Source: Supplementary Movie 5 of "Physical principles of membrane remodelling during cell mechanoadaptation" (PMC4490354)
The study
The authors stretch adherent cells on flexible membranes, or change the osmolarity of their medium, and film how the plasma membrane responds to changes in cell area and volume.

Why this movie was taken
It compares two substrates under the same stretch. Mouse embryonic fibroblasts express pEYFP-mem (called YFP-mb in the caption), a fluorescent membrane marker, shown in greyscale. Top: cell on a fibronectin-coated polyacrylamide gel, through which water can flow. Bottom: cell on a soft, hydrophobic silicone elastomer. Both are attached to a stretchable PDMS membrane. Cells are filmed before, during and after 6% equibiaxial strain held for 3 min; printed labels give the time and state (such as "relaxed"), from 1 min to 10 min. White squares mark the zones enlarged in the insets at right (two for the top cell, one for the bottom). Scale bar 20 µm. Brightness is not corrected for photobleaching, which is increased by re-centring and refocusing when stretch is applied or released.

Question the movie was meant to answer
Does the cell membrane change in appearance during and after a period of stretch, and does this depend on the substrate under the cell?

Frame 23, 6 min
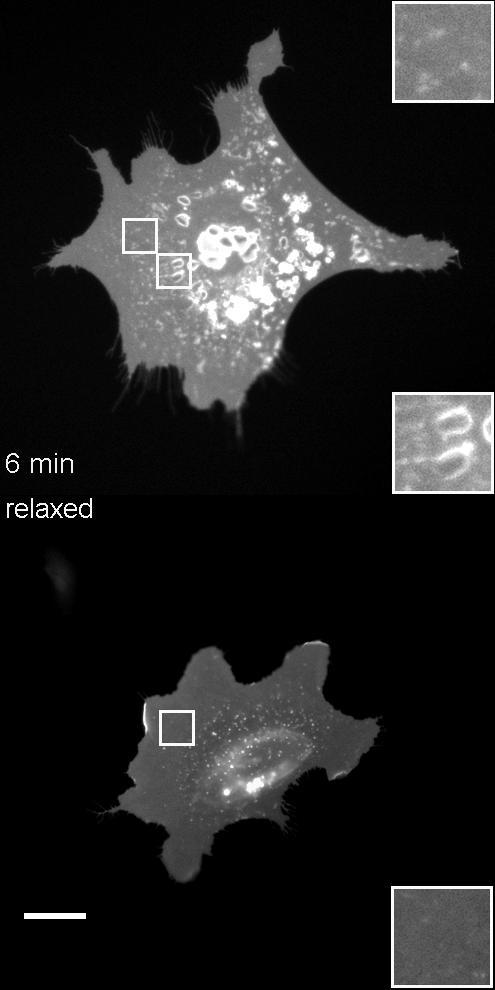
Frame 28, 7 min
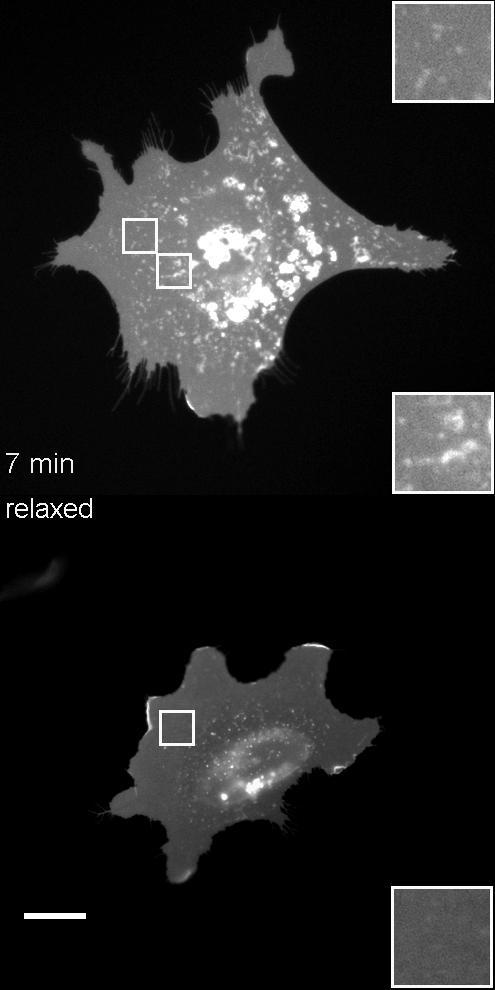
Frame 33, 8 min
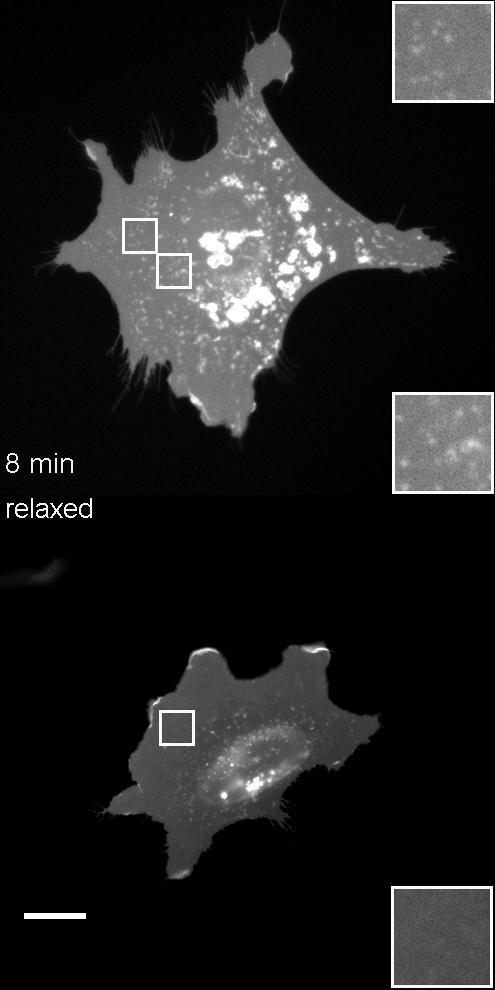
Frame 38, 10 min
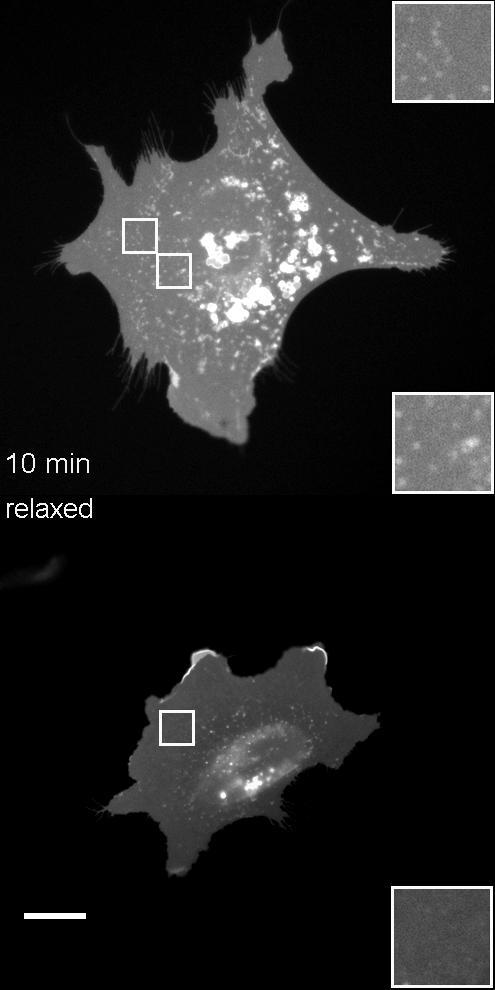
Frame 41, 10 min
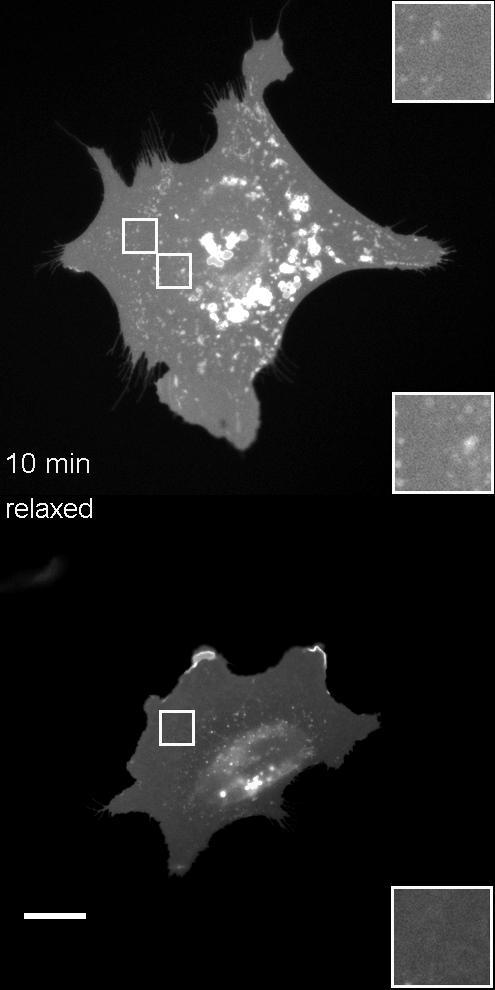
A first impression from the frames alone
Rounded, dim-centred bodies outlast the collapse of the nuclear dilations. Seen: bright rounded bodies separate from the ring cluster and remain five minutes after release over an area that was bare before. One pulls away from its neighbour and rounds up at the end. Inference: some dilation membrane may close off into large compartments, a macropinocytosis-like uptake driven from the substrate side, rather than flattening back. They could also be undrained pockets still open below.

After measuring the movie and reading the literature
Membrane pockets in nuclear area drain slowly
In one stretched cell on a water-filled gel, four of five clustered membrane pockets in the nuclear area leave bright remnants more than five minutes after release while six scattered pockets flatten away; slow draining is the likeliest reason, and whether any remnant has sealed off inside the cell was not tested.

The deciding test is missing: no dye, z-stack or endosome marker says whether these bodies are sealed inside the cell or still open to the gel. Everything below comes from one cell.

When this fibroblast on a polyacrylamide gel is released from stretch, water leaving the gel inflates the basal membrane into vacuole-like dilations. Five rings appear together in a nuclear area that was bare one frame earlier. At the last frame, more than five minutes on, 4 of 5 of those sites are still mostly bright and one has vanished; 0 of 6 scattered rings elsewhere remain so. The bright area goes from 84 to 2995 pixels, then down to 1278. Clipping is heavy, so brightness is a rough guide (0.58 of peak at the end). One body has a measurable rim and dimmer centre from frame 32 on. It rounds up and a cleft opens beside it, but it stays joined; no body is seen to detach. Dim-centred profiles also exist beside the nucleus before release.

The likeliest reading is slow collapse of dilations loaded with extra membrane. The gel goes on thinning for about five minutes after release, so it is still expelling water during most of this period (Supplementary Fig. 5a). The authors also show that dilations receiving stretch-released membrane keep about 0.55 of their signal at six minutes, against about 0.1 without it (Fig. 7k). Their model predicts narrow-necked spheres in such a case, which would look rounded without being closed. What counts against this as a full account is that the same gel flow and release acted on the scattered rings, which vanished. Something local, such as merging, size or poor drainage near the nucleus, must matter; that is inference.

Sealing remains possible. The paper names endocytic detachment as one resorption route, and a model of giant vacuoles discusses pinching of the basal pore while noting no clear evidence. Against it, the follow-up study found reservoirs unlikely to pinch off directly, though it did not test these large dilations.

None of five other movies opened repeats this, and none has the same condition. ATP-depleted cells keep collapsed dilations, which shows that remnants can persist when resorption fails. A moving body in Movie 4 has no proven origin in a dilation.

The paper plots the general behaviour and shows this cell only just after release. What is left as new is the contrast between clustered and scattered rings in one cell. Dye loaded under the cell and then washed out would decide it.

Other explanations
1. Sealing into large endosome-like compartments, about 15%. For: late cleft and rounding of 1 body; the source lists endocytic detachment or vesiculation as possible resorption routes; stretch release transiently raises fluid uptake; a giant-vacuole model discusses actin pinching of the basal pore as a way to closed-off vacuoles, while noting no clear-cut experimental evidence. Against: 0 detachments, continuing shrinkage; the follow-up study judged reservoirs unlikely to pinch off directly and saw no endosomes at reservoir sites, although it tested reservoirs, not large gel-driven dilations. 2. Collapsed membrane folds with no fluid left, akin to the paper's 'collapsed VLDs', about 10%: fits the bright filled parts, less the dim-centred ones. It cannot be separated from the main reading without z data. 3. Pre-existing endosomes moved in, or clipping and out-of-focus light, about 5% together for the main mass. Against: sites traceable to rings; unclipped rims; persistence also in area.

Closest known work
Nearest: PMC4490354 (source, opened): Fig. 7k already plots slow loss of membrane-loaded VLDs; left as new is only that, in one gel cell, 4 of 5 clustered rings in the nuclear area persist and 0 of 6 scattered ones do. PMC6181995 (opened, passages): fluid uptake rises after stretch release and hypo-to-iso shift; reservoirs unlikely to pinch off directly; VLDs not needed for uptake; did not follow gel-driven dilations. PMC9944300 (opened, passages): inverse-bleb model of giant vacuoles in Schlemm's canal cells; considers pinching into closed vacuoles as a possibility without clear evidence; different cells and pressure source. PMC10916863 (title and abstract opening only): stretch regulates macropinocytosis in Hydra.

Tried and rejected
Per-site residual test across movies: in Movie 4 sites included endomembrane (13 of 21 sites with residual >0.4, values above 1), so no rate comparison is drawn; in Movie 3 bottom 4 of 18 sites were >0.4, three of them in the bright central endomembrane region judging by position and values near or above 1. In the main movie this test gave residuals of 0.43 and 0.53 at two further sites (357,247; 259,147), which I did not verify as rings, so 'scattered rings vanish' is limited to the 6 counted. First Movie 4 tracker locked on the box border and was discarded; the bounded one followed a rounded body about 5.6 µm (bar taken as 62 px) at contrast 1.63-1.87, but it emerges from behind the box border near endomembrane, so a VLD origin is not shown. Movie 6, on the ordinary substrate, shows reservoirs and no ring dilations. Literature searches for macropinocytosis after tension loss found no direct match in this corpus.

